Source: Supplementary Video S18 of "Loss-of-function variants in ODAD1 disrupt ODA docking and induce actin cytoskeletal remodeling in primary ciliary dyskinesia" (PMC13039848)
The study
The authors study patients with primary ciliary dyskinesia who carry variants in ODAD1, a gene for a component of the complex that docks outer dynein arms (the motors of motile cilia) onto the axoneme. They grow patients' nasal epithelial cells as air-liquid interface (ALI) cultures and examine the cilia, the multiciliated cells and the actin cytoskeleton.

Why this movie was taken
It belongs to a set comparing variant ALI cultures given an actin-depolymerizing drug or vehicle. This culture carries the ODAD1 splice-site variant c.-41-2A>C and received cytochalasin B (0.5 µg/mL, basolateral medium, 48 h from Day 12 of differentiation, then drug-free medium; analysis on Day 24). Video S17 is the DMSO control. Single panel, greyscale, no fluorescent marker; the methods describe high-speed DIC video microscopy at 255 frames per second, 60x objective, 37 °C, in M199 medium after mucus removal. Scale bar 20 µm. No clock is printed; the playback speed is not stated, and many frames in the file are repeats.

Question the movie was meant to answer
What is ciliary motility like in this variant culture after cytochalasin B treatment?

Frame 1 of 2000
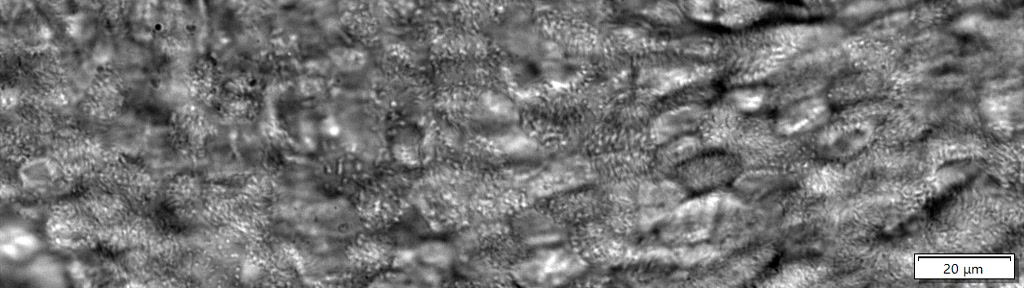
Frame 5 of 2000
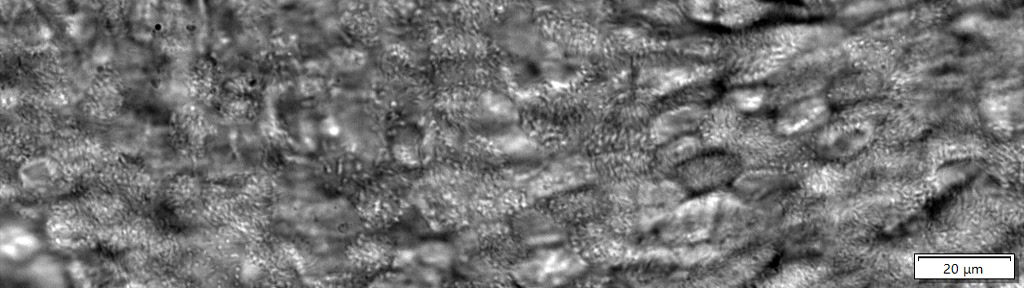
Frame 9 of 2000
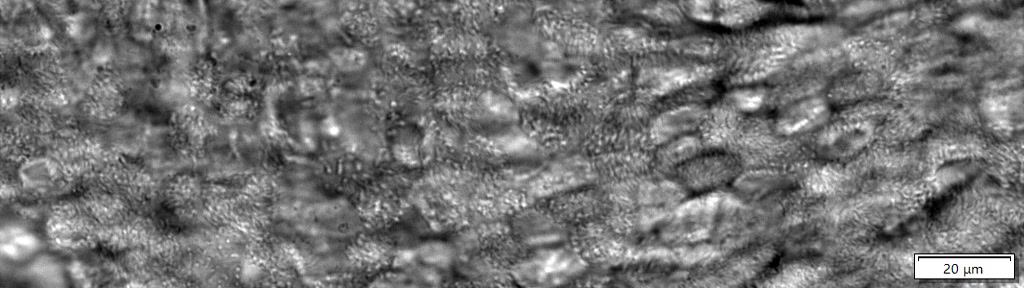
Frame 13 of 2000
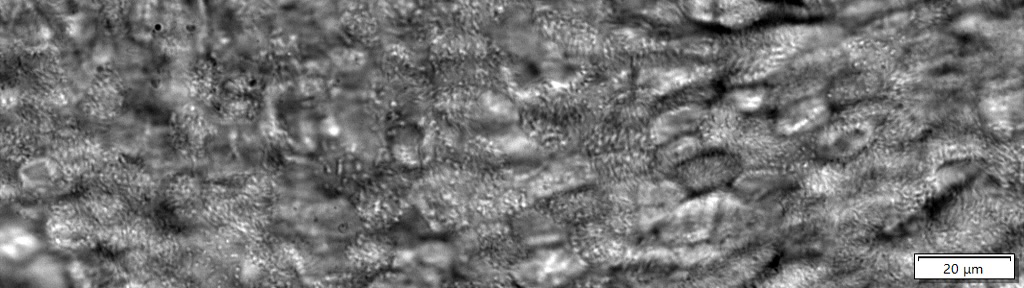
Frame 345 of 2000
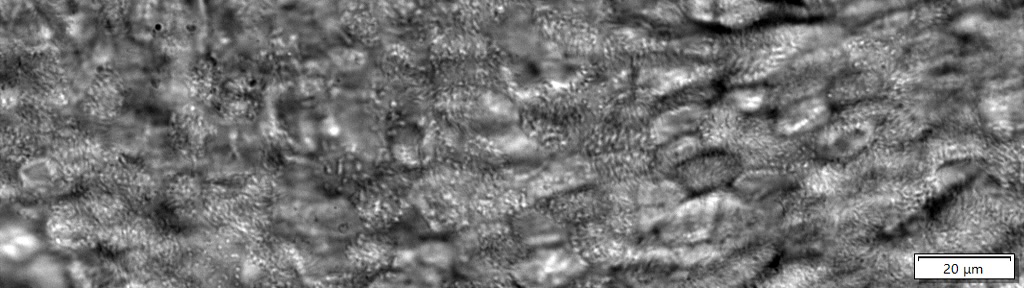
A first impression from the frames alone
A single cilium-like point keeps oscillating slowly while its neighbours stay still. The notes record one small dark point swinging over about 1.5 to 2 µm, about 16 times from start to finish, near 2 Hz if every frame is newly recorded, with less even timing later on. Nearly all the surrounding cilia-like texture keeps its arrangement. A repeated back-and-forth over seconds is not a jolt, and it is too regular for simple diffusion, so an active axoneme probably drives it. If ODAD1 supply is only reduced by the splice-site variant, most axonemes may fall below the number of docked outer arms needed to oscillate and a rare one may pass it. Inner arms alone in an unusually free cilium are another explanation. Sparse all-or-none activity would suggest that motility depends on a threshold in motor number, not on a proportional loss of speed. The point could also be a particle attached to a cilium.

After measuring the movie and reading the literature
One slow-swinging spot among still ODAD1-mutant cilia
In one film of airway cells that lack a protein needed to attach the main motors of cilia, one cilium-sized spot swings back and forth about twice a second, and slow movement is also seen in a film of the same variant without the drug, although the paper scores such cultures as not beating at all.

What could not be tested comes first: the movie does not identify the motor, shows no traceable shaft, and gives one field per condition.

The first reader's swinging point is real. In S18 one cilium-sized spot moves about 1.7 um back and forth through the whole movie, with 15 counted peaks at 0.50 s. Its autocorrelation has a second peak of 0.56, above the 0.33 reached by the top 0.1% of matched random motion, though the spot was chosen as the strongest in the field. How even the beat is depends on the counting method: CV 0.12 in one, 0.22-0.28 in two others, which random motion can also give. The motion is local, falling to background about 2.6 um away, while whole-field vibration is at about 20.7 Hz. The healthy control, with 50-72 beats per file, supports the time scale.

It may not be the only one. Three further spots in S18 have 8-16 peaks but do not clearly exceed noise, so of 20 active regions 1 is confirmed as rhythmic.

The drug is not needed for slow motion. In S13, the same variant without drug, seven traced sites swing or flip with periods of 0.62-1.03 s, but they were not put through the same noise test. In S17, the DMSO control, most of 11 plotted sites jump between positions irregularly. The other variant does not separate cleanly: S16 has 1 active region, but S15 has 14, nearly all in an edge zone that I did not trace. I therefore make no claim that the variants differ.

The idea of a threshold in outer-arm number is not supported, nor directly tested. The paper reports no full-length ODAD1 and complete outer-arm loss in this variant, with inner arms kept. Inner arms alone are the simpler inference. A published ODAD1 case with some outer arms beats at 6.1 Hz. A particle carried by an active cilium remains possible.

Such motion is known in kind: ODAD1-mutant cilia are described as mostly immotile with a few stiff, dyskinetic ones; PCD samples can mix static and twitching cilia; algae without the docking complex move slowly and jerkily. The source text mentions low-amplitude beating in S10-S14, yet Fig. 2i plots 0 Hz and the text speaks of immotility. What is left as new is small: a rate for slow residual motion in cultures scored as zero. Blind counting over many 10-second fields, then staining inner and outer arms in the same cells, would decide it.

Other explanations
(1) Rare cilia with enough outer arms (the threshold idea): about 12%. For: few movers in S18; a leaky splice site is conceivable, and averaged cryo-EM would miss a rare cilium. Against: no full-length protein and complete outer-arm loss; a case with some outer arms beats at 6.1 Hz. Not directly tested. (2) Particle or tether on an active cilium: about 12%; not excluded, still needs an active axoneme. (3) Fluid or stage movement: about 6%; vibration is at 20.7 Hz and the 2-Hz signal is local. (4) Thermal motion of a tethered point: about 3%; autocorrelation is beyond matched noise, with the selection caveat. (5) Cytochalasin-induced rescue: about 4%; S13 without drug has more active regions, 47 against 20, but it is another recording and S17 (DMSO) has 15. (6) Non-ciliary cell motion: about 8%; more plausible for the one-off steps.

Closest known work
Nearest: PMC8835943 (opened), which cites ODAD1-mutant cilia as 'mostly observed to be immotile, with only a few cilia showing a stiff, dyskinetic beating'. Same gene, same rare movers; left as new: only a rate (about 2 Hz for 1 spot; 0.62-1.03 s periods at 7 sites in S13) in a variant with outer arms reported absent. PMC3934921 (opened): PCD samples mixing static and twitching cilia, many static after ALI culture, one nearly static at <1 Hz. PMC5349678 (opened): Chlamydomonas oda3-6 lacks docking complex and outer arms but moves slowly and jerkily. PMC10651219 (opened): ODAD1 splice genotype with reduced but coordinated beating. PMC2650261 (opened): DNAI1-deficient cilia called immotile on a 400 ms kymograph, which could miss 1-2 Hz. PMC13039848: source paper.

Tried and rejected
A variant contrast (inner-arm integrity read out by flipping) was in my first draft; dropped because S15 has 14 active regions against 15 in S17, S15's were not traced, and noise differs between films (frame-to-frame difference 6.6 in S16, 5.2 in S17, 3.8 in S18). The claim of several independent oscillators in S18 was narrowed to 1 confirmed plus 3 candidates. Circulation test: mixed, undecided. Level-crossing counter: fewer events, less regular. Cross-correlation between sites, 0.17-0.30, had no null distribution, so independence is not shown. A spot at (811,0) peaked at 18 cycles but lies on the edge with CV 0.67 and was not counted. Largest-variance sites (644,230; 630,286) are steps or drifts. The dark dot at (253,82) is static.

